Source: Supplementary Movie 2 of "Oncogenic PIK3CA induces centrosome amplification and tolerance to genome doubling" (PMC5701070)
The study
The authors made mice in which one of the two Pik3ca alleles can be switched to the cancer hotspot mutation H1047R, at its normal locus, by adding 4-hydroxytamoxifen (4-OHT). They study early effects of the mutation in primary mouse embryonic fibroblasts (MEFs), including on centrosomes and cell division.

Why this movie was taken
It is one of three movies of mutant MEFs made to follow the fate of cells with more than two centrosomes. Genotype: Cent2-GFP; Pik3ca H1047R+neo; Flpe-ERT2, treated with 4-OHT. Green is GFP-tagged centrin2, a component of the centriole; a centrosome contains two centrioles. No DNA or membrane marker is mentioned. Single panel, widefield high-content microscope. Filming began 48 h after 4-OHT treatment, for a stated 30 h at one image every 15 min; the file has 105 frames, which would be about 26 h at that interval. No clock or scale bar is seen in the first and last frames. A horizontal brightness step crosses the image in both; it is not explained.

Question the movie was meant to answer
What happens, during and after mitosis, to a mutant cell that has extra centrosomes?

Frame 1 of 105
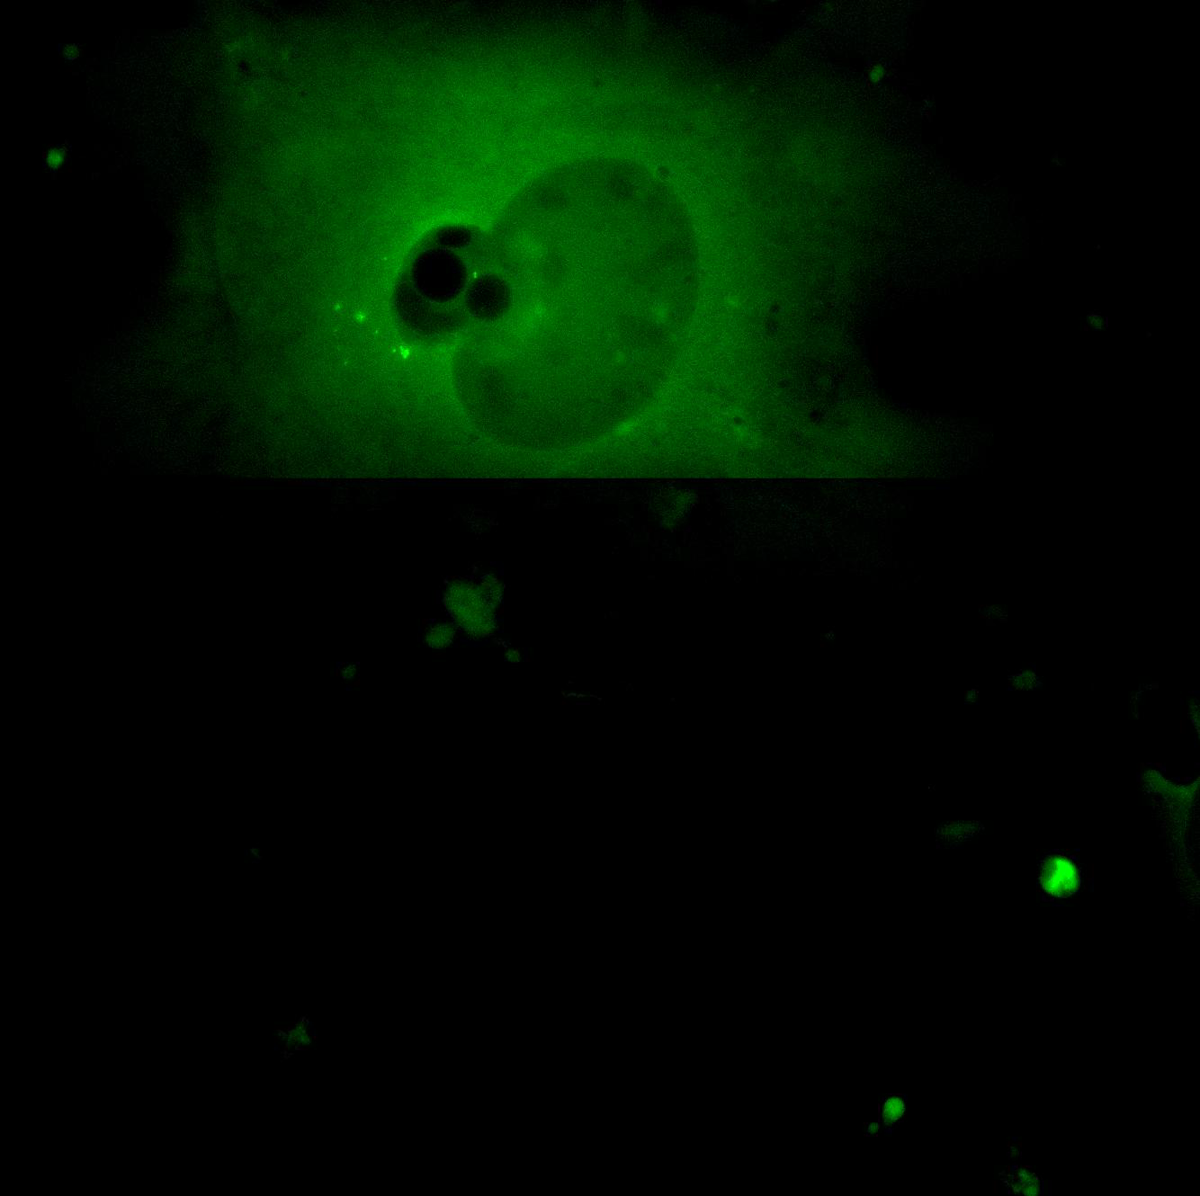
This mouse embryonic fibroblast is in interphase: its kidney-shaped nucleus is still intact, with a sharp border and less centrin2-GFP than the surrounding cytoplasm. 4-OHT, given 48 h earlier, activates Flpe-ERT2 to switch one Pik3ca allele to H1047R, a change known to make PI3Kα overactive and raise PIP3 and AKT signalling.

Normally a cell has one centrosome of two centrioles, duplicates it once in S phase, and enters mitosis with two centrosomes, one for each spindle pole. Centrin2 should therefore show two to four dots. Here more than four puncta gather beside the nuclear indentation, some tightly clustered and others scattered, consistent with extra centrioles. Some could instead be centrin aggregates or satellites, since no second centrosome marker confirms them. Free centrin2-GFP fills the cytoplasm but is excluded from rounded, vacuole-like compartments pressed into the nuclear indentation. The nucleus occupies much of the visible cell, so an earlier failed division and polyploidy are possible, but DNA content is not measured.

The test is whether these centrosomes cluster into two poles or build a multipolar spindle, and whether division then succeeds. The brightness step hides the cell's lower part, so its full outline cannot be judged.

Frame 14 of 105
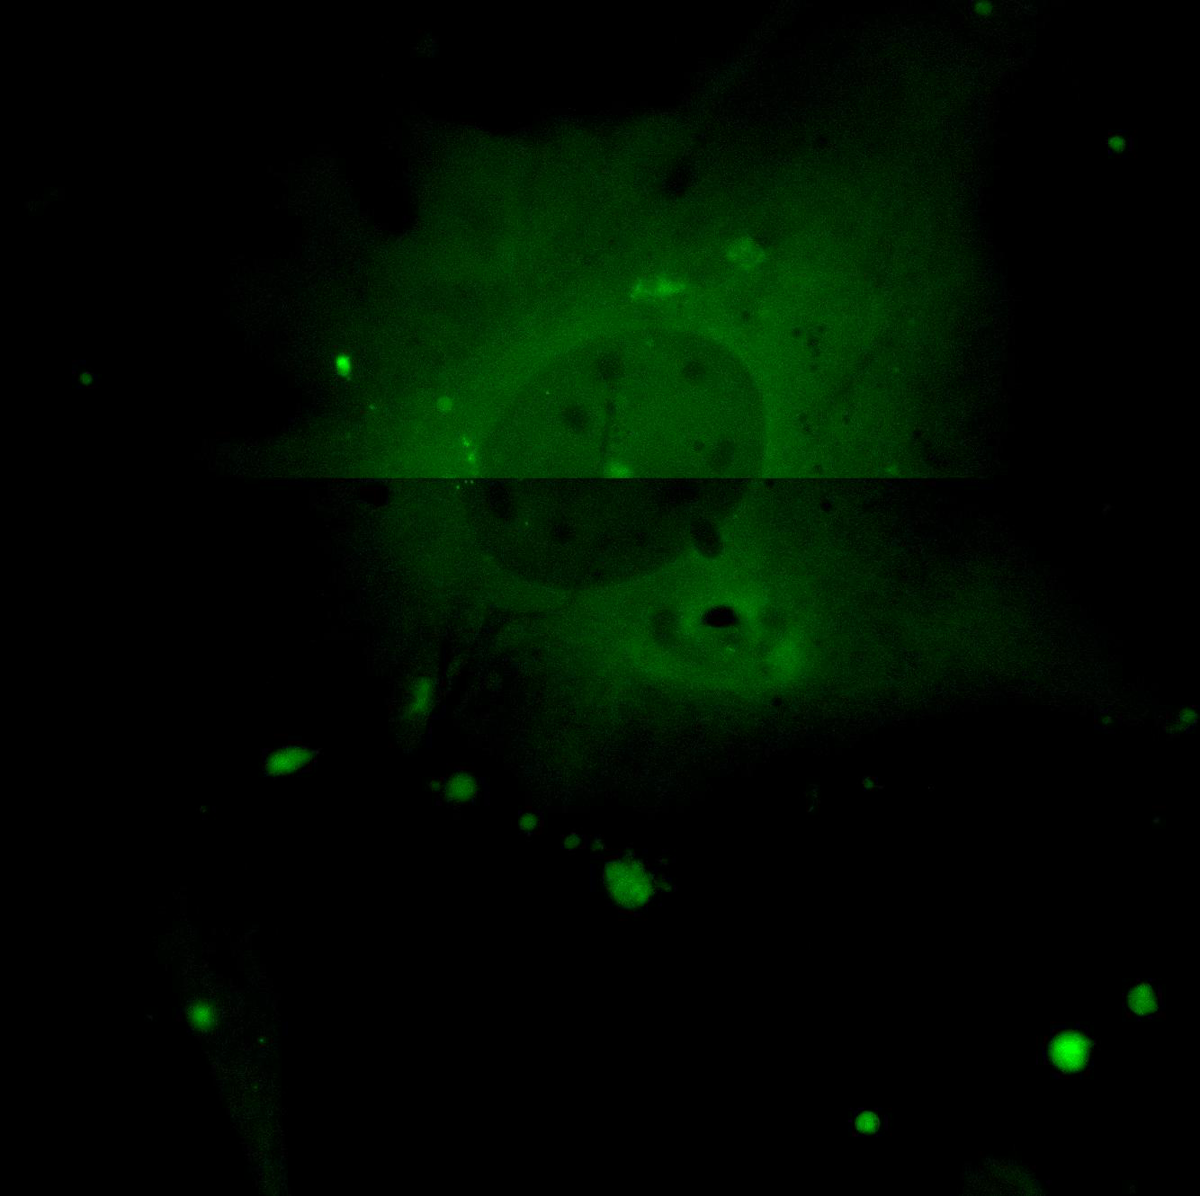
The cell stays in interphase for about 3 h 15 min at the stated interval: the nuclear border remains sharp, and the cell is spread rather than rounded. The centrin2-GFP puncta persist as a juxtanuclear group, rearranging slightly and keeping to the same side as the nucleus shifts. Their persistence and shared movement favour centrioles held near the nucleus, probably by microtubules and nuclear-envelope links, over passing debris, but do not exclude stable aggregates.

The vacuole-like compartments leave the indentation, cross the nuclear area and emerge on the far side, while the nucleus becomes a smooth oval. The kidney shape was therefore probably a reversible dent made by this soft cargo, not a fixed nuclear lobe. The compartments must pass over or under the nucleus, and the centrin2-GFP around them suggests cytoplasm folded about vacuoles, or possibly an engulfed or overlying cell body. GFP-poor spots inside the nucleus are probably nucleoli or chromocentres, with no sign yet of chromosome condensation.

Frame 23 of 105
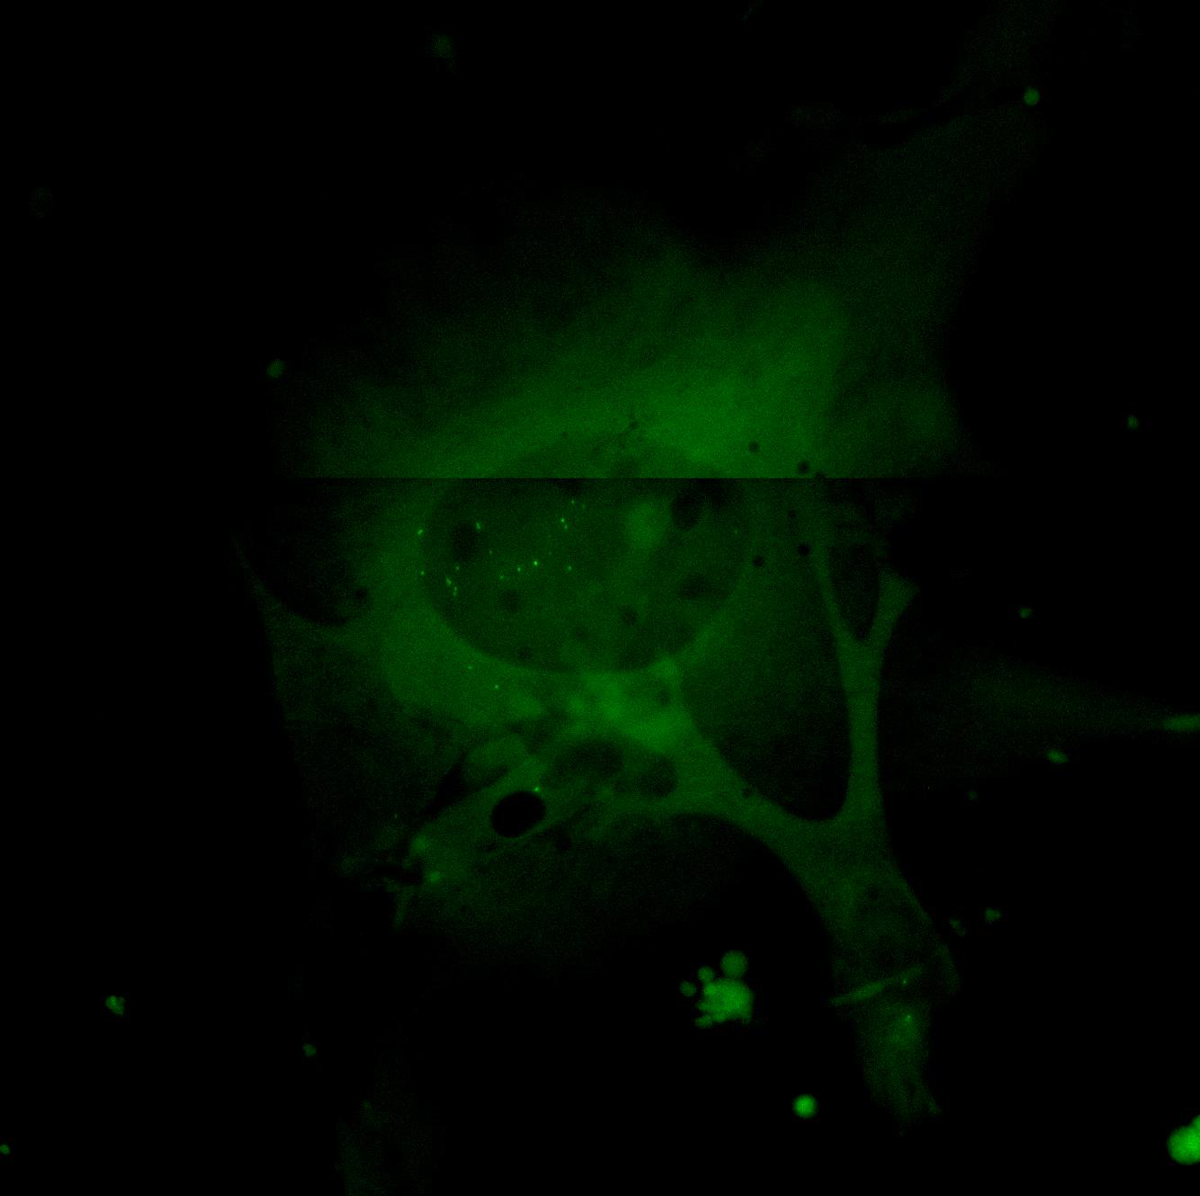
The mutant cell loosens its tight centrosome cluster while still in interphase. Over about 2 h 15 min, the compact group of centrin2-GFP puncta at the nuclear rim splits into pairs and small groups, some staying at the rim and others spreading across the nuclear face. More than ten are now resolved, far above the normal two to four, which strengthens the case for extra centrioles; most probably come from unclustering rather than new assembly. They must lie above or below the nucleus, since its border and GFP-poor nucleoli or chromocentres remain intact.

Centrosomes commonly separate in G2 as linkers dissolve and kinesin-5 and dynein move them along microtubules and the nuclear envelope. That could be starting here, but the cell has not rounded.

A neighbouring fibroblast also moves in and extends branched processes toward the vacuolar region. That region now looks continuous with one branch and carries its own centrin2 dot, so it may belong to an overlapping cell, as suspected earlier.

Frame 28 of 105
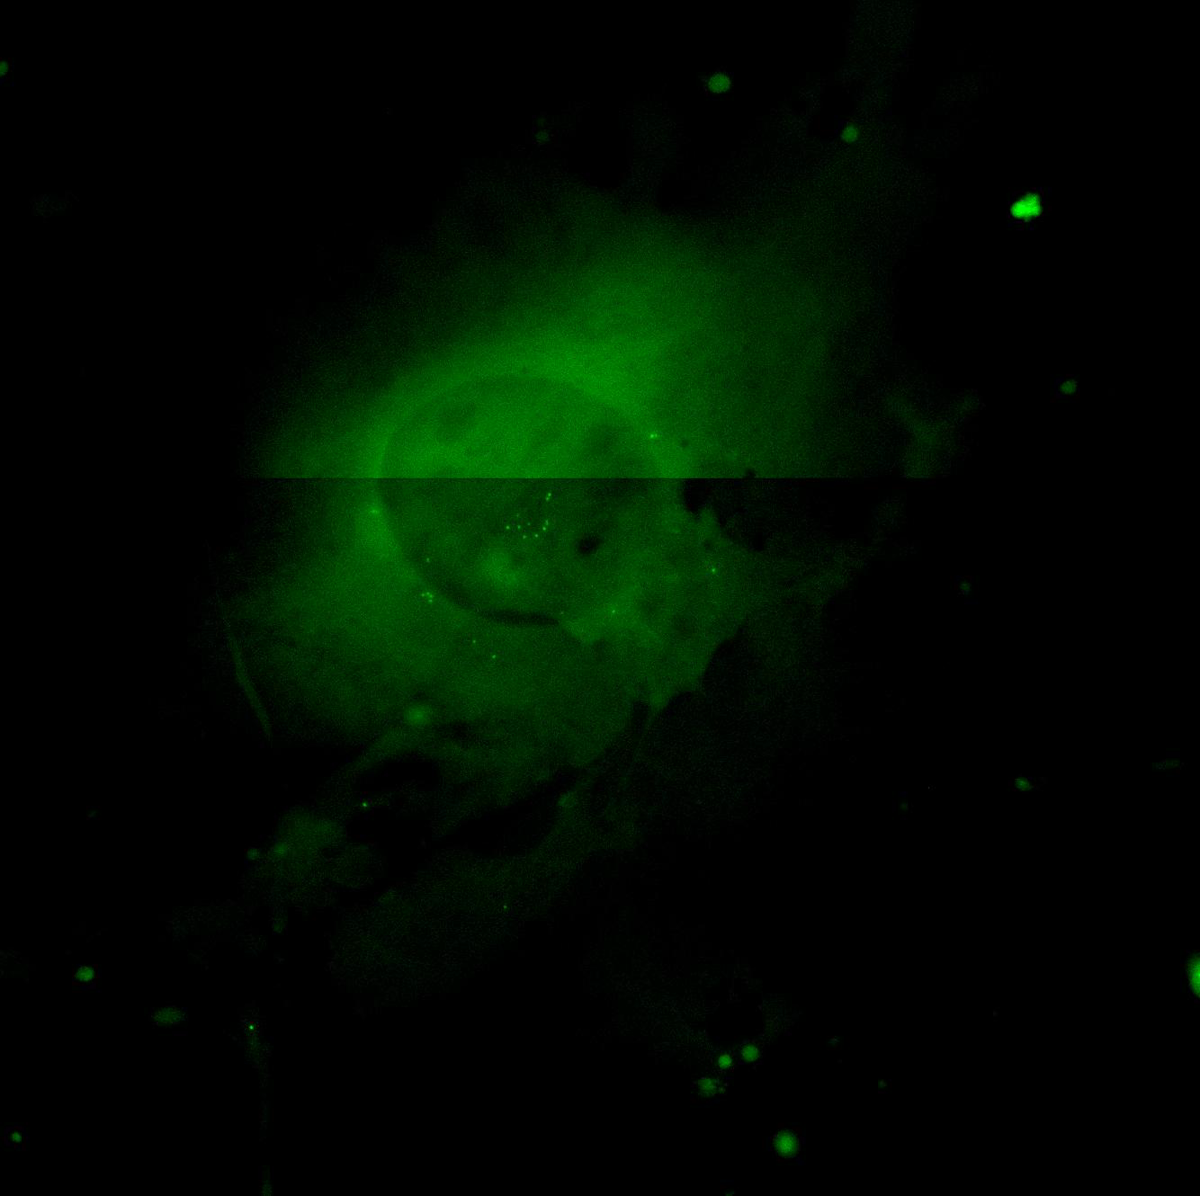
The extra centrosomes are regrouping around a nucleus that is still intact. Over about 1 h 15 min, scattered puncta converge on one spot on the nuclear face, pack tightly within an hour, then loosen into a small cloud of about ten. Other puncta stay in separate groups around the nuclear rim. The unclustering noted earlier is therefore reversible, as expected if dynein and kinesins pull competing microtubule asters together and apart. Several groups could later become several spindle poles, but no spindle is visible yet.

The nucleus also looks shorter and rounder, and the cytoplasm around it brighter, consistent with early retraction before mitosis. Overlap by the neighbour could add to that signal.

The neighbour slides over or under the mutant cell with its own oval nucleus and nearby centrin2 dots. Its nucleus covers only about one-sixth of the area of the mutant's, which strengthens the earlier suspicion of polyploidy; flattening adds to area, so this is not a DNA measurement. Primary fibroblasts do double their genomes spontaneously in culture, mostly through failed cytokinesis [PMC13147676]. Dark openings across the mutant nucleus are probably gaps between the neighbour's processes, so at least some of the earlier "vacuoles" were probably such gaps.

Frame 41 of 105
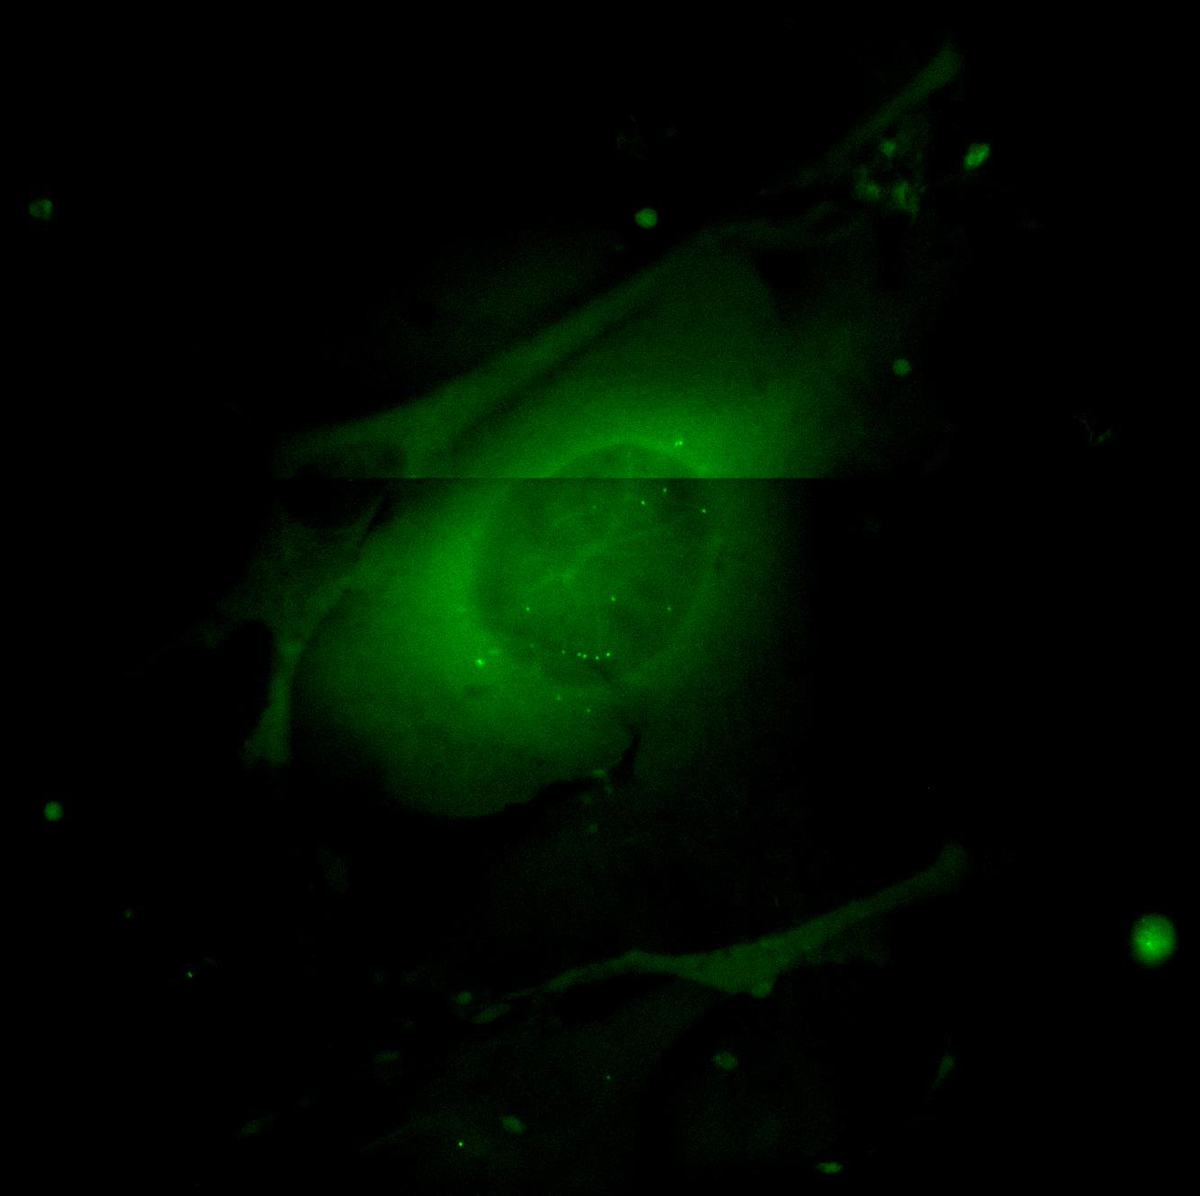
The mutant cell is still in interphase about 3 h 15 min later, so the brightening I read as early mitotic retraction was probably mostly overlap by the neighbour. That neighbour slides across the mutant nucleus and off its far side, carrying its own nucleus with it. Its moving edge briefly left a lens of uncovered nucleus, which supports the earlier "vacuoles" being gaps.

The extra centrosomes again pack together, then disperse more widely. The cloud tightens within about an hour, then loosens into a row along the nuclear rim and single puncta across the nucleus. Another group stays separate and ends as a compact spot in nearby cytoplasm. No lasting two-pole arrangement has formed.

Fine branching lines now cross the intact nucleus and persist after the neighbour clears it. They are probably nuclear-envelope grooves filled with cytoplasmic centrin2-GFP, pressed in by actin or microtubules. Dynein-driven folding precedes envelope breakdown in other cells, and cytoplasm brightens around this rounder nucleus, so prophase may be near, but this is unproven without a DNA marker.

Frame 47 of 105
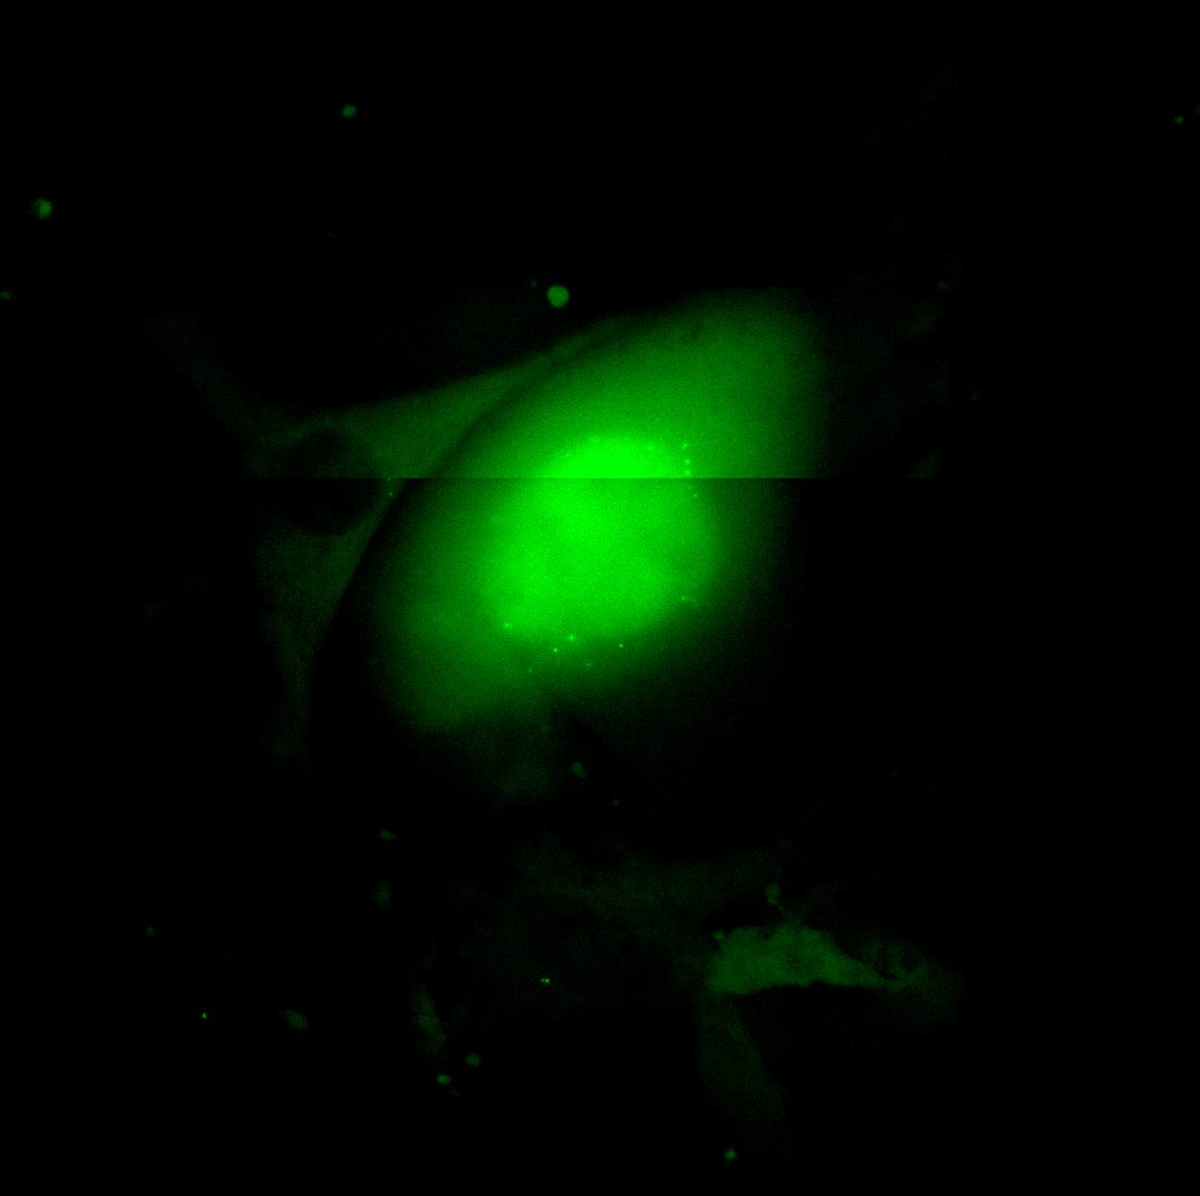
The mutant cell now enters mitosis, most probably through nuclear envelope breakdown. For about 1 h 15 min the nucleus keeps excluding centrin2-GFP while the cell withdraws its margins into a compact oval and its cytoplasm brightens as it thickens. Then, within one 15-min interval, the nuclear region becomes brighter than the cytoplasm, as expected if the barrier fails and soluble centrin2-GFP floods in. The excess over cytoplasm probably reflects greater cell thickness there and, as in other cells, exclusion of organelles from the spindle region. A burst of nuclear import through a still intact envelope is an alternative, since the region keeps a fairly sharp edge.

Beforehand, the nuclear lines become straighter and roughly parallel to the cell's long axis, then vanish with the flooding, supporting envelope grooves and the earlier prophase guess.

The extra centrosomes enter mitosis unclustered: several line one side of the former nucleus, others the opposite side, with stragglers between. Bright signal may hide more. Two broad poles or several remain possible; no spindle is visible.

